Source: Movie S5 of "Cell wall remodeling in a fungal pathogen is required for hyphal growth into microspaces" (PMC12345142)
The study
The authors place microconidia of Fusarium oxysporum, wild type or single-gene deletion mutants, in a PDMS microfluidic device and film the hyphae at channels much narrower than a normal hypha (channel width about 1.4 µm, wild-type hypha about 4.3 µm). They compare mutants in different signalling and cell wall genes.

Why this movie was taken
It shows the chs5Δ mutant (label "chs5 D", D for delta), which lacks the chitin synthase Chs5; chitin is a cell wall component. Other movies show the wild type and other mutants. The images are label-free, transmitted-light, greyscale, with no fluorescent marker. Three parallel units are stacked in the view; in each, a wider compartment on the left tapers into a narrow channel that opens into another wide compartment on the right. Conidia are loaded on the left, in potato dextrose broth at 25°C. One frame every 20 min; the printed clock (h:min) runs from 00:00 to 10:20. Scale bar 20 µm.

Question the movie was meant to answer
How do hyphae without Chs5 grow and look before, in and beyond the narrow channels, if they get that far?

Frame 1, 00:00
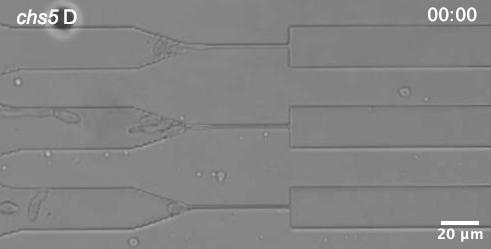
Each Fusarium microconidium here can germinate and send out a hypha that extends only at its tip. Secretory vesicles deliver membrane and wall-building enzymes to the apex, turgor pushes the soft new wall outward, and chitin and glucan cross-linking stiffen it behind the tip, fixing the hypha as a tube. Chs5 is one of several chitin synthases, so the mutant should still make some chitin, but its wall may hold its shape less well against turgor. In F. oxysporum, losing either chitin synthase with a myosin-like motor domain gives balloon-like swellings along the hyphae [PMC3276572]; Chs5 probably belongs to that group. The channel tests whether a tip can narrow to about a third of normal hyphal width, keep its polarity, and recover beyond the exit.

Germination has already begun. In the middle unit, a plump conidium carries a germ tube that runs along the wall away from the channel, with a line at its base that may be a septum. In the lower unit, a curved, elongated cell tapers toward the wall and is probably germinating beside a spindle-shaped conidium. A few cells sit in each upper and middle taper and one plugs the lower mouth. The first 10 µm or so of the upper and middle channels already looks different from the rest, so two germ tubes have probably entered. The far compartments are empty.

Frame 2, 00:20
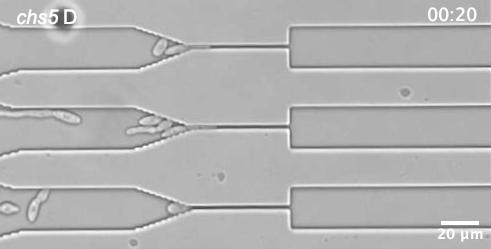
Two germ tubes have entered their channels. In the upper and middle units, the first 12 and 15 µm of channel beyond the conidia looks paler than the rest, because hypha has replaced medium there, while the lower channel is still almost uniformly dark. The mutant can therefore narrow its growing tip to fit, with the vesicle supply still focused on a very small apex. The tips have moved by only about 2 µm since 00:00, but the sharper focus makes that figure rough.

The tapers hold two conidia above, a small cluster including one elongated cell in the middle, and one conidium below at the channel mouth. The free germlings changed little. The curved lower cell is now clearly a conidium with a narrower germ tube reaching the wall. These short tubes show no obvious ballooning, so losing Chs5 has not abolished polarized growth, and other synthases probably supply enough chitin for now.

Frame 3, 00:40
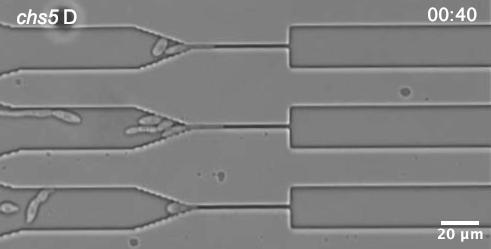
The mutant's tips are probably extending inside the channels. The paler stretch has moved forward by roughly 2 µm in the upper channel and 3 to 4 µm in the middle one, while the far ends stay dark. An overall brightness change would not shift that boundary along the channel, so this strengthens the reading of hyphae in the channels. The rate, about 0.1 to 0.2 µm per minute, is slow but near the limit of what these frames can resolve. A tip confined to about 1.4 µm has little surface for vesicles to fuse with, and a young germling has little cytoplasm behind it to supply them, so either could limit speed without any Chs5 defect.

In the lower unit, the conidium at the mouth may be starting a germ tube into its channel, as a short paler stretch now extends past it. The free germling's tube still meets the wall, perhaps beginning to turn along it. Neither it nor the other germ tubes show clear swelling, and the far compartments remain empty.

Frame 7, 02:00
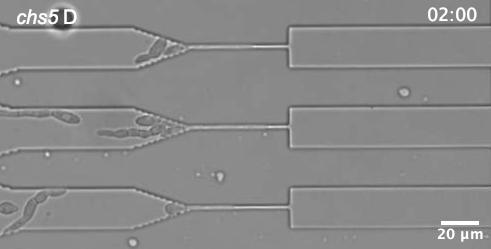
All three mutant tips are now advancing through their channels at a steady pace. Since 00:40 the upper tip has moved about 19 µm, the middle about 23 µm and the lower about 18 µm, or 0.23-0.29 µm per minute, leaving roughly 19, 11 and 29 µm of unfilled channel ahead. Each apex thus keeps its polarity and vesicle supply while squeezed to about a third of its normal width, and it speeds up as the germling behind it grows.

The germlings are also opening second growth sites. The curved germling in the lower unit has sent a new tube from the opposite end of its conidium to the lower wall, about 14 µm within 80 minutes, while its first tube has turned along the upper wall. The conidium in the upper taper has put out a tube pointing away from the channel, and the elongated cell in the middle taper has grown about 14 µm backward. Bipolar germination is common in *Fusarium* conidia, so this need not be a Chs5 defect.

The newer tubes look uneven, with bulges between constrictions, especially in the middle cell. Some constrictions probably mark septa; the bulges could mean wall yielding to turgor where chitin is reduced. No hypha has emerged into a far compartment.

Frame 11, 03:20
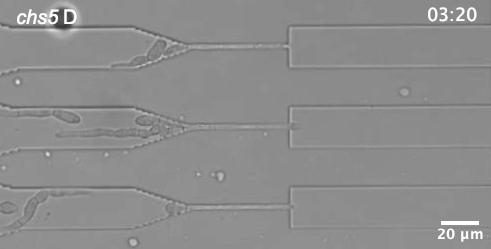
The mutant can cross the whole channel. The middle tip was already past the exit at 02:40, having covered the roughly 53 µm channel at about 0.35 µm per minute, and the lower tip, which filled its channel at up to 0.4-0.5 µm per minute, is just showing at its exit. Confinement itself therefore did not slow these apices. The upper tip behaves differently: after a steady 0.25-0.3 µm per minute it reached about 3 µm short of its exit by 03:00 and has not moved since. A contrast step has also appeared in that hypha, about 16 µm behind the tip, perhaps a new septum or a change from dense apical to more vacuolated cytoplasm.

The middle tip was about 7-8 µm out by 03:00 and gained nothing by 03:20. It may be reorganizing its vesicle supply as the apex is freed, but this is a guess.

Growth away from the channels continues. The middle cell's backward tube gained about 20 µm, and the upper backward tube and the lower wall-following tube about 12 µm each. Their newest stretches are thinner and more even than the bulging older segments, so swelling is not happening at every tip. Whether those bulges reflect Chs5 loss remains open.

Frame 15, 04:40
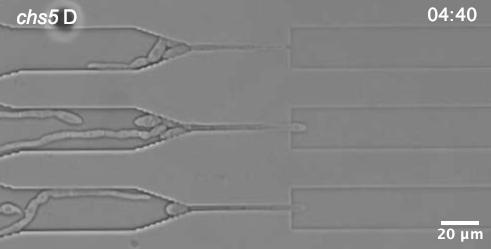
Mutant tips that have crossed a channel are now nearly stalling, while those on the loading side keep extending. The lower tip was about 5 µm past the exit at 03:40 but only 7-8 µm by 04:40; the middle reached about 9 µm by 04:00 and has barely moved since. The middle stub is blunt and 3-4 µm across, near normal hyphal width, so turgor has probably re-expanded its soft wall without visible bursting. The upper tip still sits about 3 µm short of its exit. Confinement may have disrupted the apical vesicle supply, but the surroundings are changing too: the walls of the far compartments matched the loading side in contrast until 02:40 and now have about a quarter of it. Focus alone would not do this, so the fluid there is probably becoming denser, perhaps as water leaves through the PDMS behind hypha-plugged channels. Rising osmotic pressure would sap turgor at exactly these tips.

The wall-following tube gained about 32 µm and now heads down the lower taper. The middle backward tube grew at least 30 µm and left view; the upper one gained about 12 µm. Losing Chs5 thus does not prevent sustained polarized extension. The spindle-shaped conidium has put out a narrow process that reaches the curved germling, possibly a conidial anastomosis tube; in this species these are thinner than germ tubes [PMC5937734].

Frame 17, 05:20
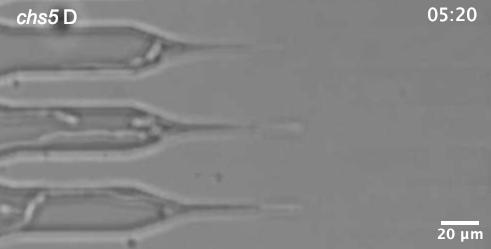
The two mutant tips beyond the channels remain stalled, while hyphae on the loading side kept extending at least until 05:00. The middle and lower stubs are still about 7-9 µm past the exit, and the upper tip has not emerged. Over the first 20 minutes, the upper backward tube and the lower wall-following tube each gained about 7 µm, roughly 0.35 µm per minute. The arrest is therefore confined to tips at or beyond the exits. Those tips share a passage through the channel, but they also share a changing environment: the outlines of the far compartments have faded until they are no longer visible, while the loading side stays visible through the same blur. The far fluid has probably become about as refractive as the PDMS, which would mean strong concentration. A tip that has lost its focused vesicle supply, one starved by poor flow through the narrow segment, and one losing turgor to a concentrated medium would all fit.

In the lower channel, a brighter stretch now begins about 15 µm before the exit; defocus at 05:20 makes its meaning uncertain. The stubs show no visible bursting, but survival of the apex can't be judged from outline alone. The spindle-shaped conidium stayed joined to its neighbour by a thin, beaded neck at 05:00, though the frames cannot show whether they fused.

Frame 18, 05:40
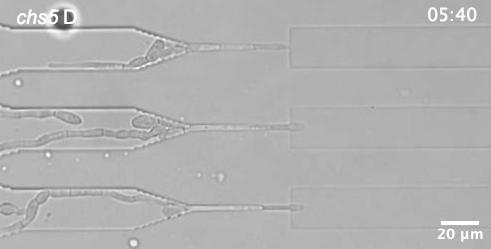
The mutant hyphae are dividing into compartments while the tips at and beyond the exits remain arrested. With focus restored, two crosswalls about 18 µm apart are clear in the middle backward hypha, and the free middle germling and the upper backward tube each have one near the base. They may have formed earlier, but they show that the mutant can build septa without Chs5, probably using other chitin synthases. The older middle hypha is about 4-5 µm wide and still gently uneven, while the upper tube narrows smoothly toward its tip, so strong ballooning is absent.

The middle and lower stubs remain about 7-8 µm past their exits, intact in outline, and the upper tip shows no clear exit. In the lower channel, a sharp contrast boundary lies about 14 µm before the exit, and the upper hypha keeps its older step about 19 µm before its own. A septum could lie at either; in Neurospora, crosswalls keep forming inside such channels when tip growth is inhibited [PMC8092280]. The stretch beyond the lower boundary has taken on the contrast of denser material. The faint outlines of the far compartments are now reversed relative to the loading side, so their fluid probably exceeds the PDMS in refractive index. Water drawn out of the apical compartments could both condense them and stop their growth.

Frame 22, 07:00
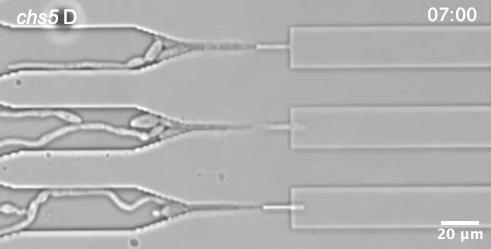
The mutant hyphae have sharply divided far compartments that no longer grow, while the parts behind the channels keep growing. In the upper channel, the last 17-18 µm brightened between 06:00 and 06:20 beyond a boundary that has stood in the same place since 03:20; the lower channel already had one. These bright stretches do not resemble medium-filled channel, which was dark at comparable focus at the start. They look denser than the PDMS, as cytoplasm that has lost water would, or as an opened tube filled by concentrated far-side fluid. The middle stub has faded, which would follow if the fluid around it now nearly matches it. Septal plugging could seal the boundaries, but no rupture is visible, and neither death nor loss of contents can be read here. The outlines of the far compartments stay reversed, so the altered fluid remains a likely stress on these apices. Behind its boundary, the upper hypha has begun to broaden.

On the loading side, the upper backward tube gained about 22 µm. The lower wall-following tube reached the mouth conidium or wall by 06:00, then bowed progressively away from the wall; its blocked apex is probably still adding length, so the shaft buckles. The middle hypha arches similarly. These walls bend without visible collapse. The lower mouth conidium has a new bump facing away from the channel, probably another germ tube.

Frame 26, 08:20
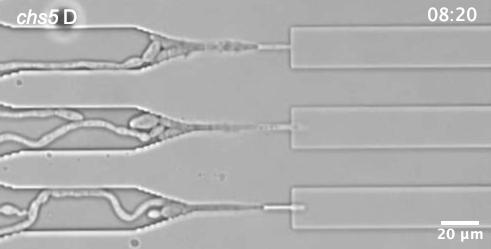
The upper hypha, or several hyphae beside it, is forcing the PDMS walls of the channel apart. Behind the fixed boundary, the outline has become thick and lumpy, about 4-5 µm across against 2.5-3 µm at 06:00, and the part in the taper has also broadened. The middle channel has widened more modestly since 07:00 and the lower one only slightly, so the upper is an extreme case of something shared. A turgid segment blocked ahead could spread sideways, with Chs5 loss making its wall yield more easily. Widening alone is not a mutant trait, however: wild-type hyphae also thicken and divide by crosswalls inside these channels, and in the hog1Δ mutant later hyphae push in beside the first. Extra branches entering from the taper therefore fit equally well.

The far segments show no regrowth. The lower boundary and stub are unchanged. The middle distal segment turns patchy and its stub fades further, which could mean altered contents or a closer optical match to the changed far fluid; neither proves death.

Hyphae behind the channels remain active. The upper backward tube leaves view, the lower tube's bend deepens by about 6 µm, and the middle hypha bows more, consistent with continued extension against obstacles. The bump on the lower mouth conidium has become a plump oval, probably a short, swollen outgrowth.

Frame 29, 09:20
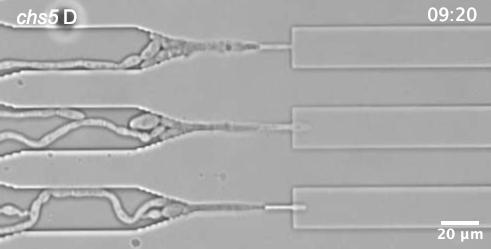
The upper mutant unit is filling up behind its blocked end, and the change now reaches back into the taper. Lumpy, granular outlines fill more of the space between the conidia and the channel mouth, while the channel part has not widened measurably since 08:20 and the boundary before the exit stays put. Several short branches packed together, or a turgid cell yielding sideways with a wall softened by Chs5 loss, would look alike, and the unlabelled image cannot separate them. Wild-type germlings also pack their taper with rounded cells and short branches, so crowding alone does not point to the mutation.

No apex has resumed growth in the far compartments, whose outlines remain reversed relative to the loading side, so the fluid there has not returned to its starting state. The lower stub and the boundary behind it are unchanged. The middle stub gains no clear length, and its distal segment, patchy at 08:20, now looks paler and more even, which could partly be focus.

Behind the channels, bending has nearly stopped: the lower tube's bow deepens by only about 1 µm, against roughly 6 µm before, and the middle hypha barely moves. Their blocked apices may have slowed or found another path. The lower outgrowth looks more elongated and pointed than the oval at 08:20, so it may be a constrained germ tube rather than a swelling.

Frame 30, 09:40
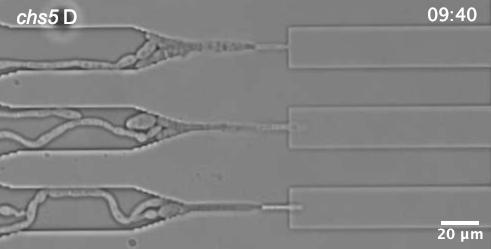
The mutant has almost come to rest in this interval. After allowing for a sideways shift of the whole view by about 2 µm, the middle and lower stubs and the sharp boundaries in the upper and lower channels have not moved, so no surviving segment has restarted growth through an old tip. The lower tube's bow and the middle hypha's arch also keep their shape, extending the slowdown seen at 09:20. Growth could continue out of view, but little new length is being pushed into these shafts.

The upper hypha stays lumpy behind its boundary without measurable widening. Its dark spots look more distinct, perhaps vacuoles, though focus also changed.

One cell deserves more attention than I gave it: the oval cell in the middle taper, about 15 by 8 µm, is roughly twice as wide as the hypha beside it. Its swelling in a wider space would fit a wall yielding without Chs5, but swollen, ungerminated conidia can look similar.

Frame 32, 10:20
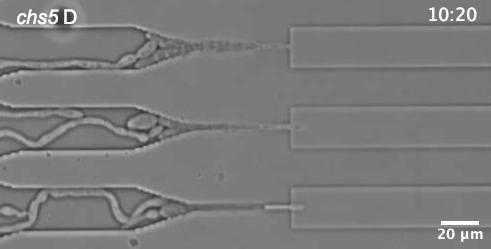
The mouth conidium of the lower unit is still growing: its outgrowth now reaches roughly 5-7 µm farther from the channel, as a tapered point passing under the bend of the bowed hypha. A plump base giving rise to a narrow point fits a delayed, constrained germ tube better than the swollen outgrowth I suggested at 08:20. The two arched shafts barely change shape, so little new length is being pushed into them.

In the upper channel, the far segment has lost most of its contrast and now looks thin and faintly beaded, while the thick, lumpy part still ends at the same place. Nothing living has visibly pushed past that point. The far segment's contents may be leaking, breaking down or coming to match the PDMS optically; focus contributes, but the lower far segment remains bright at the same focus, so its compartment is better preserved or more tightly sealed.

The middle and lower stubs still have not advanced. At the end, then, this mutant has crossed two channels and stopped just short of the exit in the third, and no tip resumed sustained growth beyond. The far compartments also still look optically altered, so the arrest cannot be assigned to the mutation, to confinement or to the surroundings from these frames.

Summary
Each *Fusarium* hypha extends at its apex, where vesicles deliver membrane and wall-building enzymes, turgor expands the soft wall, and cross-linked chitin and glucan stiffen it behind. Without Chs5, conidia still germinated, some from two ends by 02:00, and made long septate tubes. Open-space tips extended up to about 0.35-0.5 µm per minute. Two tips were probably in their channels at 00:00, the third by 00:40, and all advanced at about 0.25-0.5 µm per minute. The middle emerged by 02:40 and the lower by about 03:20, but both stalled 7-9 µm beyond; the upper stopped about 3 µm short of its exit at 03:00. From about 03:20 the far compartments lost their contrast with the PDMS, and by 05:40 it had reversed, so their fluid probably became concentrated. Sharp boundaries marked off far segments in the upper channel (from 03:20) and lower channel (from 05:20). The upper hypha thickened from about 06:20. Hyphae on the loading side grew and bowed against obstacles until about 08:20, then nearly stopped bending, while a mouth conidium continued its outgrowth.

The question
Partly answered. Before the channels, mutant hyphae are tubular, 4-5 µm wide, polarized and septate, with mild unevenness. Inside, all three narrow and keep growing as fast as in open space, so confinement alone does not stop them. Beyond, two emerge as short stubs that never resume sustained growth (03:20 to 10:20). In the paper's wild-type movie, all three hyphae emerge and grow tens of micrometres further, one after a slow first hour, and almost all wild-type hyphae passed in an earlier study [PMC8092280]. The contrast fits a defect after exit, but the wild type's far compartments faded only partly and recovered, whereas here they reversed. Hyperosmotic fluid, lost polarity, septal sealing and poor supply all remain possible, so three channels cannot assign the arrest to Chs5.

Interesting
1. The far compartments changed optically in every later frame, at either focus, starting around the time the hyphae filled the channels. Water loss through PDMS, which is known to dry closed chambers [PMC9599855], could have concentrated medium beyond the plugs and halted the tips. High confidence in the optical change, low to moderate in the cause. Test with a tracer dye, humidified or perfused far compartments, and wild type alongside.

2. The upper and lower far segments end at sharp boundaries about 14-19 µm before the exit, and look dense rather than empty. They may be septum-bounded apical cells that lost water. The upper channel also thickened behind its boundary, either a yielding wall or extra hyphae squeezing in, as in the hog1Δ movie. Low to moderate confidence. Test with cytoplasmic GFP, a viability dye and wall staining.

3. The oval cell in the middle taper enlarged from roughly 10 by 5 µm at 02:00 to 15 by 8 µm by 08:20 with no clear germ tube. Wild-type cells also round up in the taper. Moderate confidence in enlargement, low in a Chs5 effect. Separately, a spindle-shaped conidium joined a neighbour by a thin process from 04:40, possibly an anastomosis tube. Test with a polarity marker and two-colour germlings.

